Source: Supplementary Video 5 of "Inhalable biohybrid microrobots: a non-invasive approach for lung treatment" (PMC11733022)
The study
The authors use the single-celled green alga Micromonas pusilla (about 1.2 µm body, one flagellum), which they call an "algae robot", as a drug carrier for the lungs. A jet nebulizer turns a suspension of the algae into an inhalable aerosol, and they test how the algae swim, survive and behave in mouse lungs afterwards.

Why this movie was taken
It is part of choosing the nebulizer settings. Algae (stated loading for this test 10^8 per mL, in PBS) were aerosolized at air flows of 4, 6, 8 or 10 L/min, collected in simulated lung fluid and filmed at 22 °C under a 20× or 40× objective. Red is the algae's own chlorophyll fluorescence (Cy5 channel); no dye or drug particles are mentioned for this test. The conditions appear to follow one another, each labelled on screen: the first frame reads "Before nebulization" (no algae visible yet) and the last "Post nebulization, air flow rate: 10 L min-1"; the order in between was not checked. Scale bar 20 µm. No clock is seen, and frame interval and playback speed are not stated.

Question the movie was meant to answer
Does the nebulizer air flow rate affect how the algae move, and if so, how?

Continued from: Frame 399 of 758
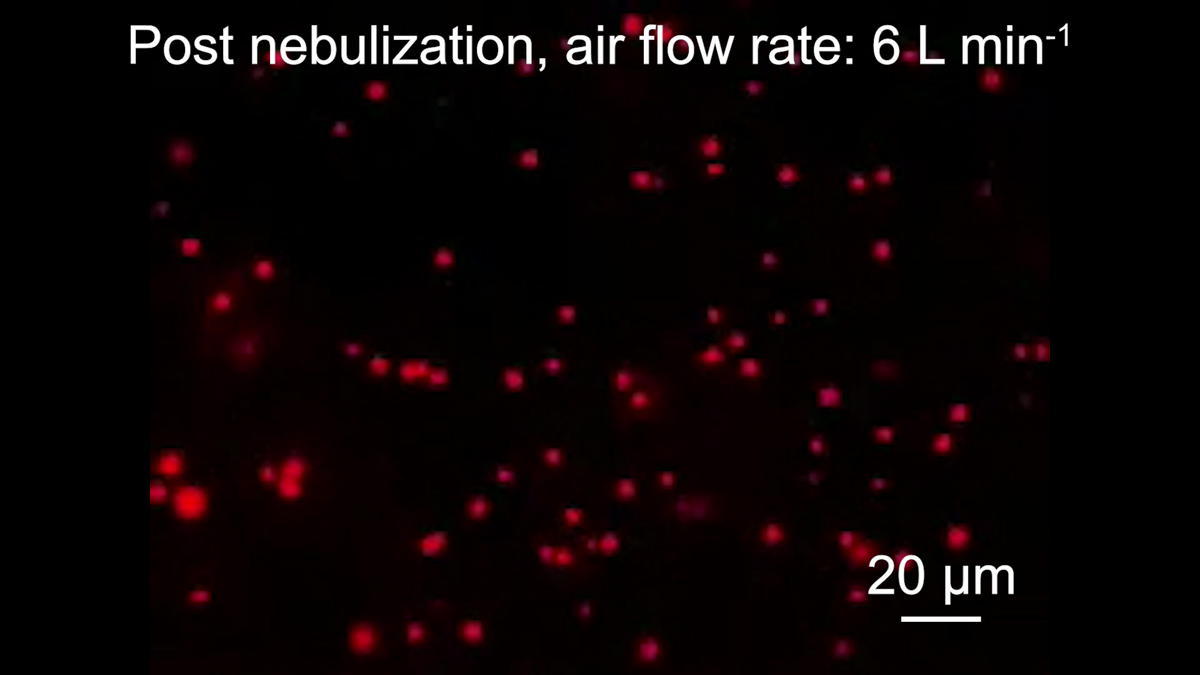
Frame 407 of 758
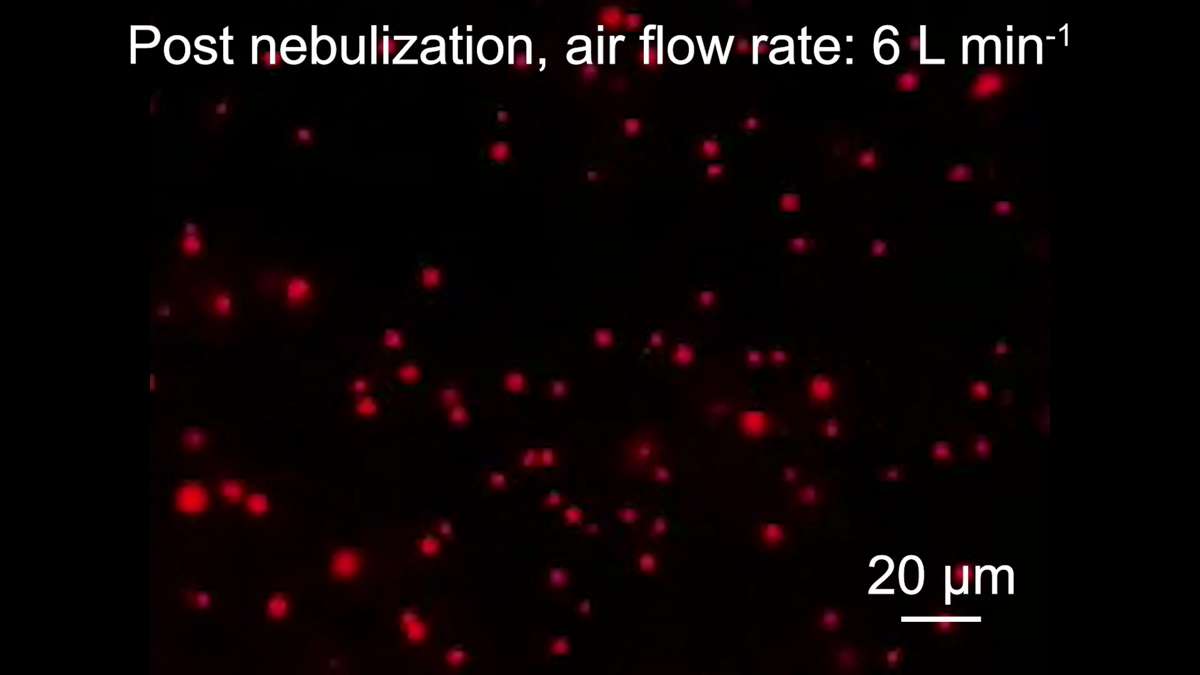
The algae nebulized at 6 L/min continue to swim, and a close trio now breaks up in three directions, strong evidence that its members are self-propelled and not bound together. One cell runs almost straight for about 25 µm in even steps, a second leaves nearly opposite it for about 21 µm, and the third turns clockwise through roughly 130°, covering about 15 µm of path but only 9 µm of ground. A nearby chain of cells bunches, then opens out, while another cell crosses the large fixed one without shifting it.

As in the earlier samples, near-straight runners therefore mix with tight clockwise turners, perhaps because depth or distance from a surface differs.

Another alga grows brighter and larger while gliding about 20 µm. That is probably a change of depth, or briefly overlapping cells, since chlorophyll content should not rise so abruptly. Straight runs cover about 2.5 µm per frame, no shorter than at baseline.

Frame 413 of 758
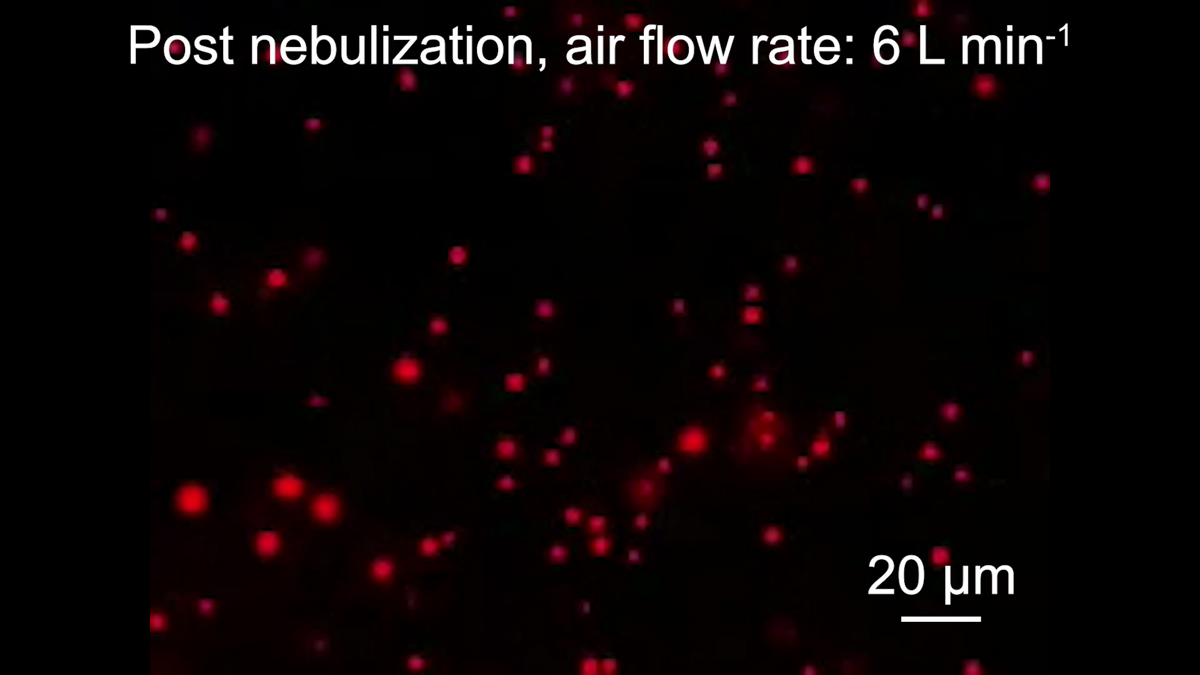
The algae nebulized at 6 L/min keep swimming along independent paths. Two close neighbours separate: one moves about 11 µm away, while the other travels about 14 µm in roughly the opposite direction and overlaps a stationary cell. Their chlorophyll signals merge into one larger, brighter spot, showing that overlap alone can produce the sudden brightening noted earlier. Beside them, another alga turns clockwise through roughly 100° in even steps, covering about 15 µm, again consistent with propulsive torque.

Near the large fixed cell, three algae move almost in parallel for 15 to 17 µm, which alone could reflect local flow. However, an overlapping pair passes nearly at right angles to them and the fixed cell stays put, so one shared current is insufficient.

A hazy signal shifts about 9 µm without dispersing, and a ringed halo forms around two sharp signals; both are probably out-of-focus algae. No rupture is evident, and straight runs keep to about 2.4 µm per frame.

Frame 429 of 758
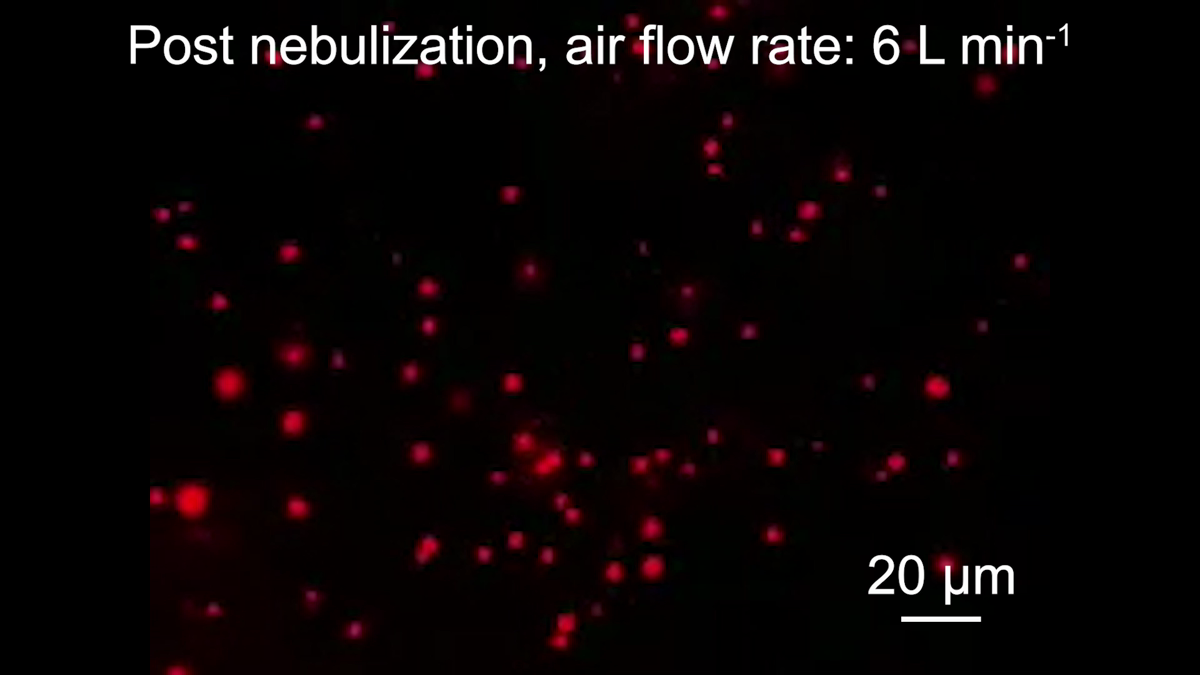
The algae nebulized at 6 L/min now show two kinds of sustained propulsion side by side. Four bright cells each travel about 40 µm in roughly even steps, about 2.3 to 3 µm per frame, matching the faster runs earlier. Meanwhile at least eight others loop clockwise on circles of about 3 to 6 µm radius, several coming close to a full lap while gaining almost no ground. Flagella and their ATP supply therefore show no sign of running down in either group.

Three of the four runners are nearly parallel and could share a current. However, the fourth diverges from them, and another cell crosses almost at right angles: it and one of the three part from about 7 µm to 33 µm. The close pair and large cell stay fixed, probably attached.

The runners bend only slightly and probably lie farther from a surface, whereas the loopers are probably held beside the glass, or pivot on a tethered flagellum. The fourth runner dims and spreads steadily along its path, again fitting a change of depth rather than chlorophyll loss. The ringed halo disperses, but one faint patch stays put; it could be an attached, out-of-focus cell or debris.

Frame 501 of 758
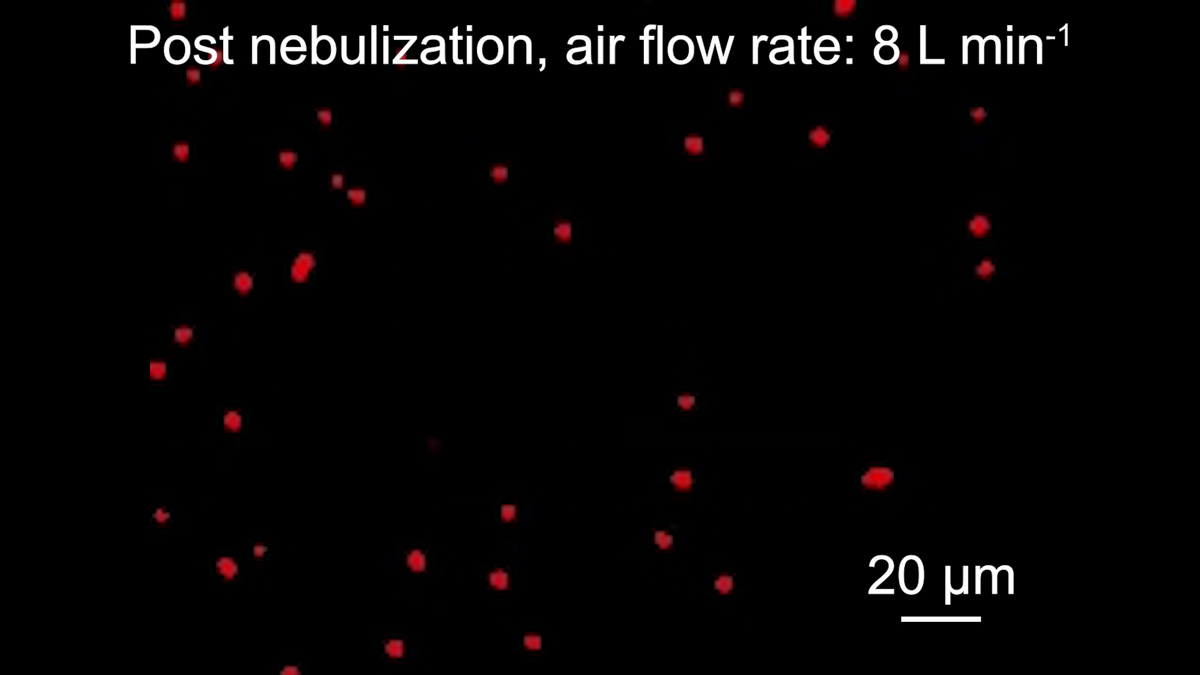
The algae nebulized at 6 L/min swim until their sequence ends, with about 60 chlorophyll-bearing cells still in view. Straight runners still cover about 2.4 µm per frame, and many others loop clockwise on circles of roughly 4 µm radius, often for a lap or more, so motility shows no sign of running down. The attached pair stays put, but the large cell creeps about 4 µm. My description of it as fixed was therefore too strong: it is probably loosely tethered and perhaps nudged by neighbours or local flow. The haze thins faster than attached cells dim, probably as out-of-focus algae leave.

The 8 L/min algae are a new sample, and only about 40 plastid-bearing cells are visible, fewer than half of the 90 that opened the 6 L/min sample. Stronger shear could have ruptured more of these wall-less cells, but lower recovery, dilution or a different field could also explain the drop. The missing haze and hard-edged signals suggest different display or exposure, which may hide faint, out-of-focus algae. Most survivors are single; two elongated signals are probably touching or overlapping cells. Whether these algae swim cannot be judged yet.

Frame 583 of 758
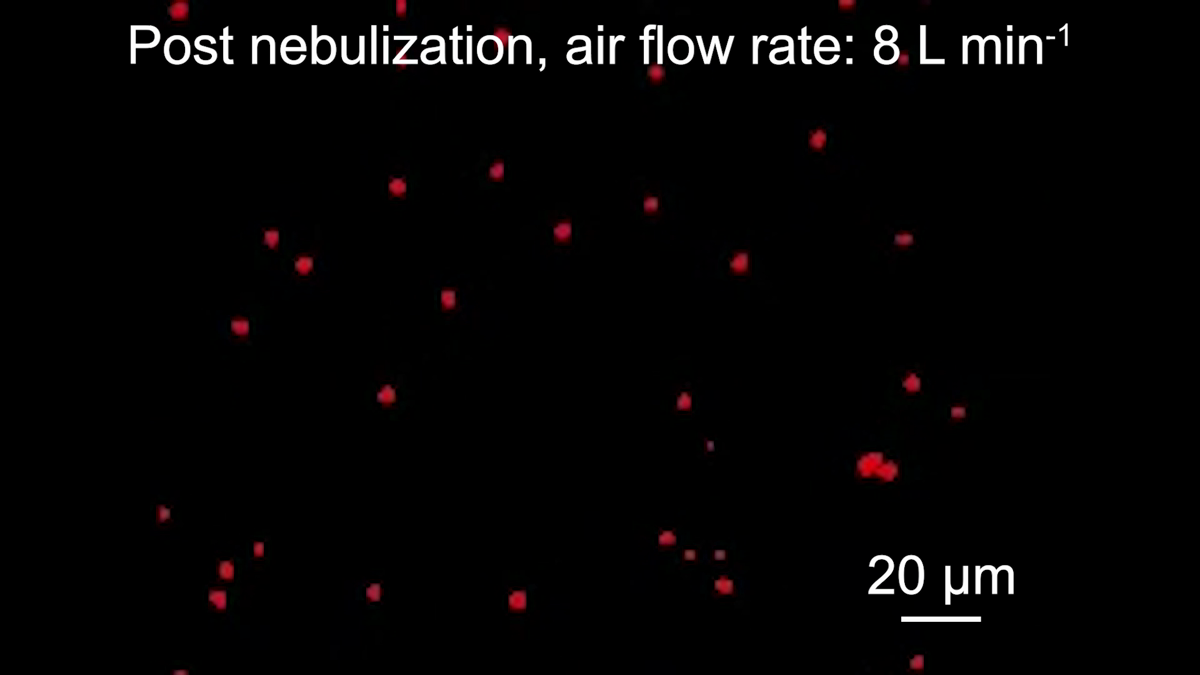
Nebulization at 8 L/min leaves swimming algae, but their paths differ from the earlier samples. Most swimmers trace broad clockwise arcs of roughly 10 to 25 µm radius, on headings that differ between neighbours, so no shared current explains them. The tight 4 µm circles common before nebulization and at 4 and 6 L/min have almost disappeared, and long straight runs are fewer. Swimmers cover about 2 µm per frame, against about 2.5 at baseline. Shorter steps could come from a different playback rate, but a changed path shape could not. Shear might have altered flagella; a different focal depth, chamber or batch could equally change how many cells swim close to the glass.

About eight to ten of roughly 40 cells hold their places, around a fifth against a tenth earlier, but their number has hardly changed. The larger share therefore mainly reflects fewer movers in view. These cells barely wander, so attachment is likelier than free, immotile drifting, though an attached cell may have lost its flagellum.

One elongated signal resolves when its partner leaves, so it was a passing contact or overlap. The second changes repeatedly as cells join and leave a group around it, and becomes compact. Numbers stay similar, giving no sign of continuing rupture after collection.

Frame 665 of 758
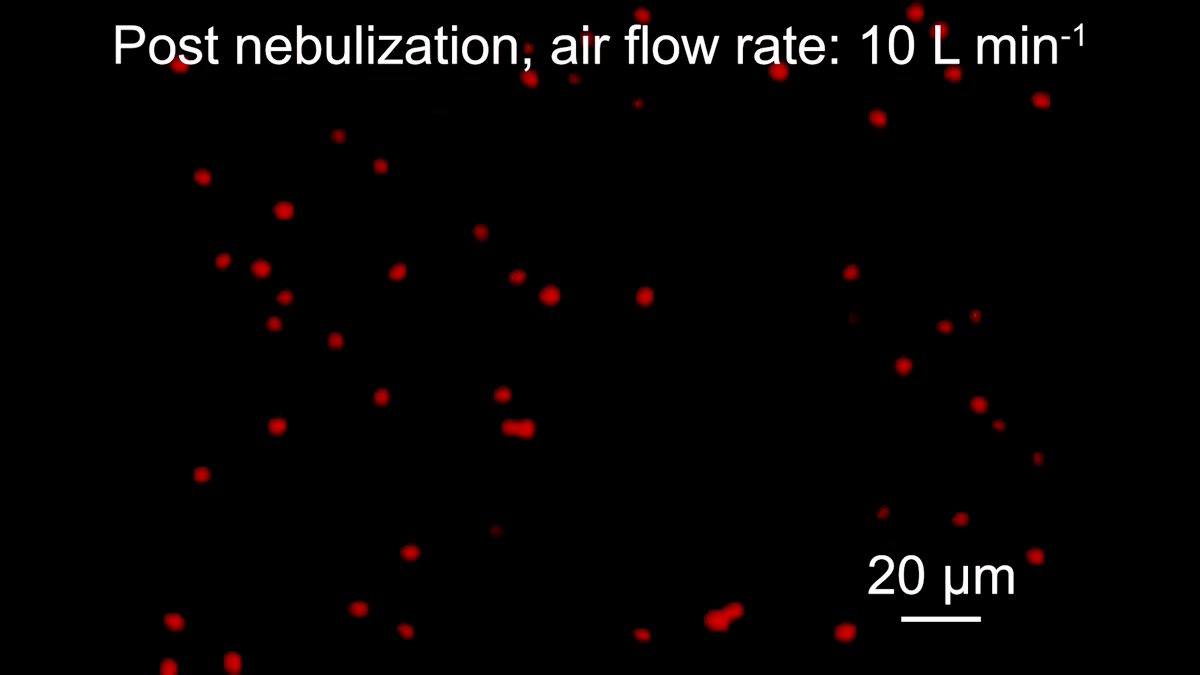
The algae nebulized at 8 L/min keep swimming in broad clockwise arcs to the end of their sequence. The compact group opens into six or seven separate algae spread over about 20 µm. Some may be newly arrived neighbours, but at least the compact form was not a firm clump, so shear probably did not glue these cells together.

The 10 L/min algae are a new sample, now followed for about 28 frames, with about 55 chlorophyll-bearing cells visible against roughly 40 at 8 L/min. If shear rupture had caused that earlier drop, the strongest flow should have left no more cells, so differences in recovery, dilution or field now look likelier.

These algae swim too: neighbours on different headings bend clockwise on broad arcs among fixed cells, covering about 1.9 µm per frame, so many flagella and their ATP supply survived the strongest flow. Path and pace resemble 8 L/min more than baseline. About eight cells stay in place, probably attached to the glass. At one such site a second cell changes sides, probably a passing swimmer.

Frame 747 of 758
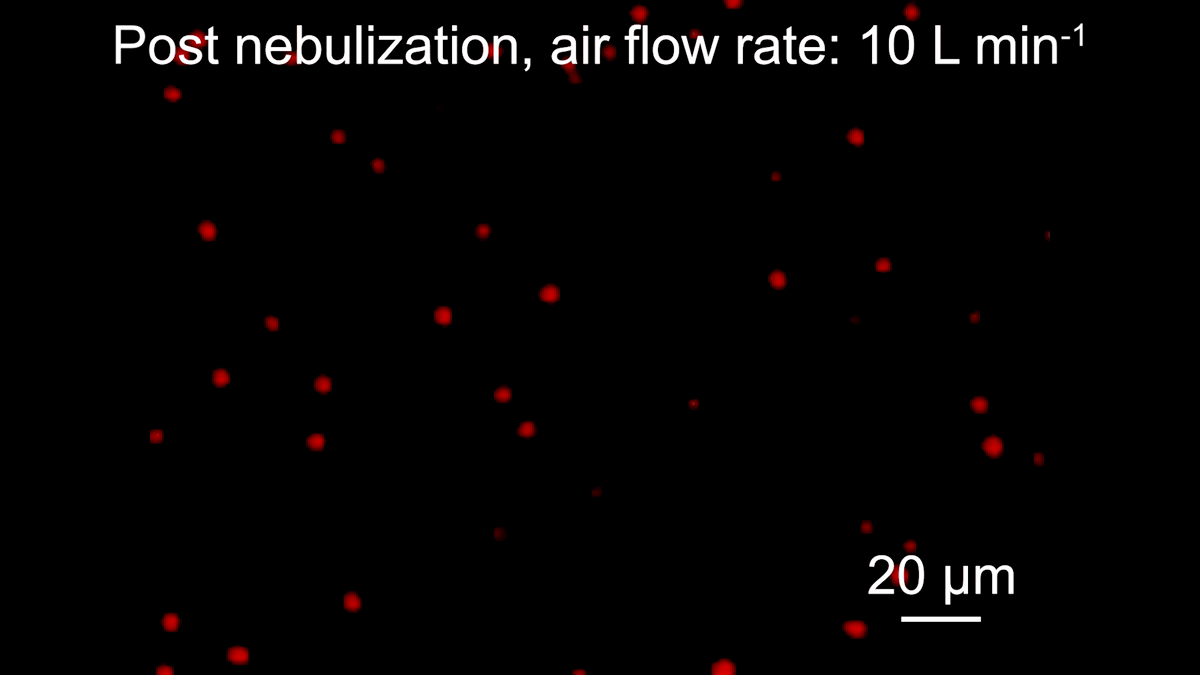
The algae nebulized at 10 L/min keep swimming through this stretch, so even the strongest flow has left many with working flagella and ATP supply. Most trace clockwise arcs of roughly 10 to 35 µm radius, some closing wide loops, at about 1.8 µm per frame; tight circles of the baseline kind are rare. This repeats the 8 L/min pattern, with paths broader than the baseline loops and steps somewhat shorter than baseline runs, but without a further change from 8 to 10 L/min.

Three times a stationary cell has company that later leaves: one partner of a touching pair soon departs, and another fixed cell is briefly elongated twice by neighbours, then stands alone. These look like passing swimmers, not lasting clumps.

About a fifth of the cells hold their places, much the same share as at 8 L/min and the same number as at baseline, so stronger shear has not visibly immobilized more cells. Several fixed cells are dimmer than the movers, perhaps because they sit slightly out of focus; lower chlorophyll is possible. About 55 cells become about 48, probably through exchange with other depths.

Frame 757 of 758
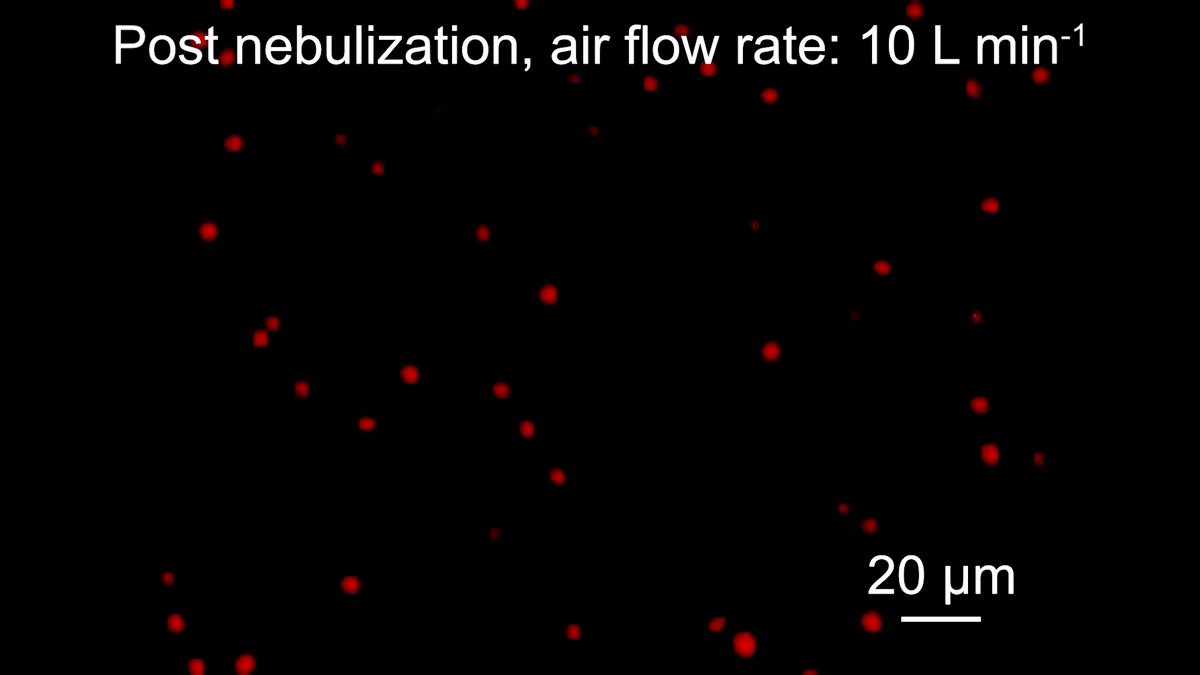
The algae nebulized at 10 L/min are still actively swimming in the last frames. Two neighbours about 14 µm apart set off in opposite directions, then one bends down and the other up. At least seven cells, starting on different headings, bend clockwise through roughly 75° to 135°, several along their own arcs of about 7 to 12 µm radius among fixed cells, which no single current or swirl explains. The turning sense seen in every earlier sample recurs, so the steering torque, probably flagellar, survives too. Another alga runs nearly straight for about 24 µm. A small cell overlaps a fixed one and leaves on its far side, again transient contact.

Most tracked swimmers cover 1.5 to 2.4 µm per frame, about a fifth less than straight runners at baseline, 4 or 6 L/min, and similar to 8 L/min. No flow abolished movement. The shorter steps and broader turns at the two strongest flows could reflect shear, but a different playback rate, focal depth or batch remains possible.

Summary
*Micromonas* carries one chloroplast, whose chlorophyll marks the cell, and one flagellum, driven by dynein and ATP. Jet nebulization might shear this flagellum or rupture the wall-less body. The movie has no clock, so times are frame numbers.

Untreated algae (111 to 233) swim from the start: some run nearly straight on all headings, others loop clockwise on circles of about 4 µm radius, and about nine stay fixed. The 4 L/min (241 to 363) and 6 L/min (371 to 493) samples repeat this mixture. At 8 L/min (501 to 623) and 10 L/min (637 to 757) fewer algae are in view, about 40 to 50, tight loops almost vanish, and most swimmers trace broad clockwise arcs. No cell is seen bursting. Each flow is a separate sample, so no alga is followed through nebulization.

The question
The movie answers it partly. No flow abolished movement: self-propelled swimming is secure in all five samples, without progressive loss. Swimmers outside tight circles cover a median of about 2.5 µm per frame before nebulization, 2.5 at 4, 2.4 at 6, and 2.0 at both 8 and 10 L/min. The apparent drop of about a fifth is a step between 6 and 8 L/min, not a steady decline, and the broader turns beside it cannot be a playback effect. Air flow need not be the cause. There is one recording per flow, and the baseline and 4 L/min recordings also serve as baseline and 10^8 per mL in the study's loading movie. There, 10^9 and 10^10 per mL show still slower swimmers and broad arcs, although the flow was probably 4 L/min. Batch, density or focal depth could therefore contribute. Without a time base, true speeds are unknown. Cell numbers do not fall steadily with flow, but recovery and dilution are unknown.

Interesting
First, nearly all curving swimmers turn clockwise, before and after nebulization. From other work, counter-rotation of propeller and body near a surface bends paths one way (PMC4438609). I am confident of the shared sense, less of the cause; small loops might also be cells pivoting on a tethered flagellum. Three-dimensional tracking near upper and lower surfaces should show opposite senses in one view; flagellar labelling would test tethering.

Second, tight loops and straight runs give way to broad arcs at 8 and 10 L/min. Altered flagella or a different distance from the glass could do this. Repeating all flows on one culture, at one depth and frame rate, would separate them.

Third, about eight or nine algae hold their places in every sample. Their share rises from about a tenth to a fifth at 8 and 10 L/min mainly because fewer movers are in view, so it does not show immobilization by shear. Attachment to glass is likely. Flagellar staining and a membrane-integrity dye, with untreated controls, would show whether these cells are damaged. Close groups repeatedly disperse, so lasting adhesion is probably rare.

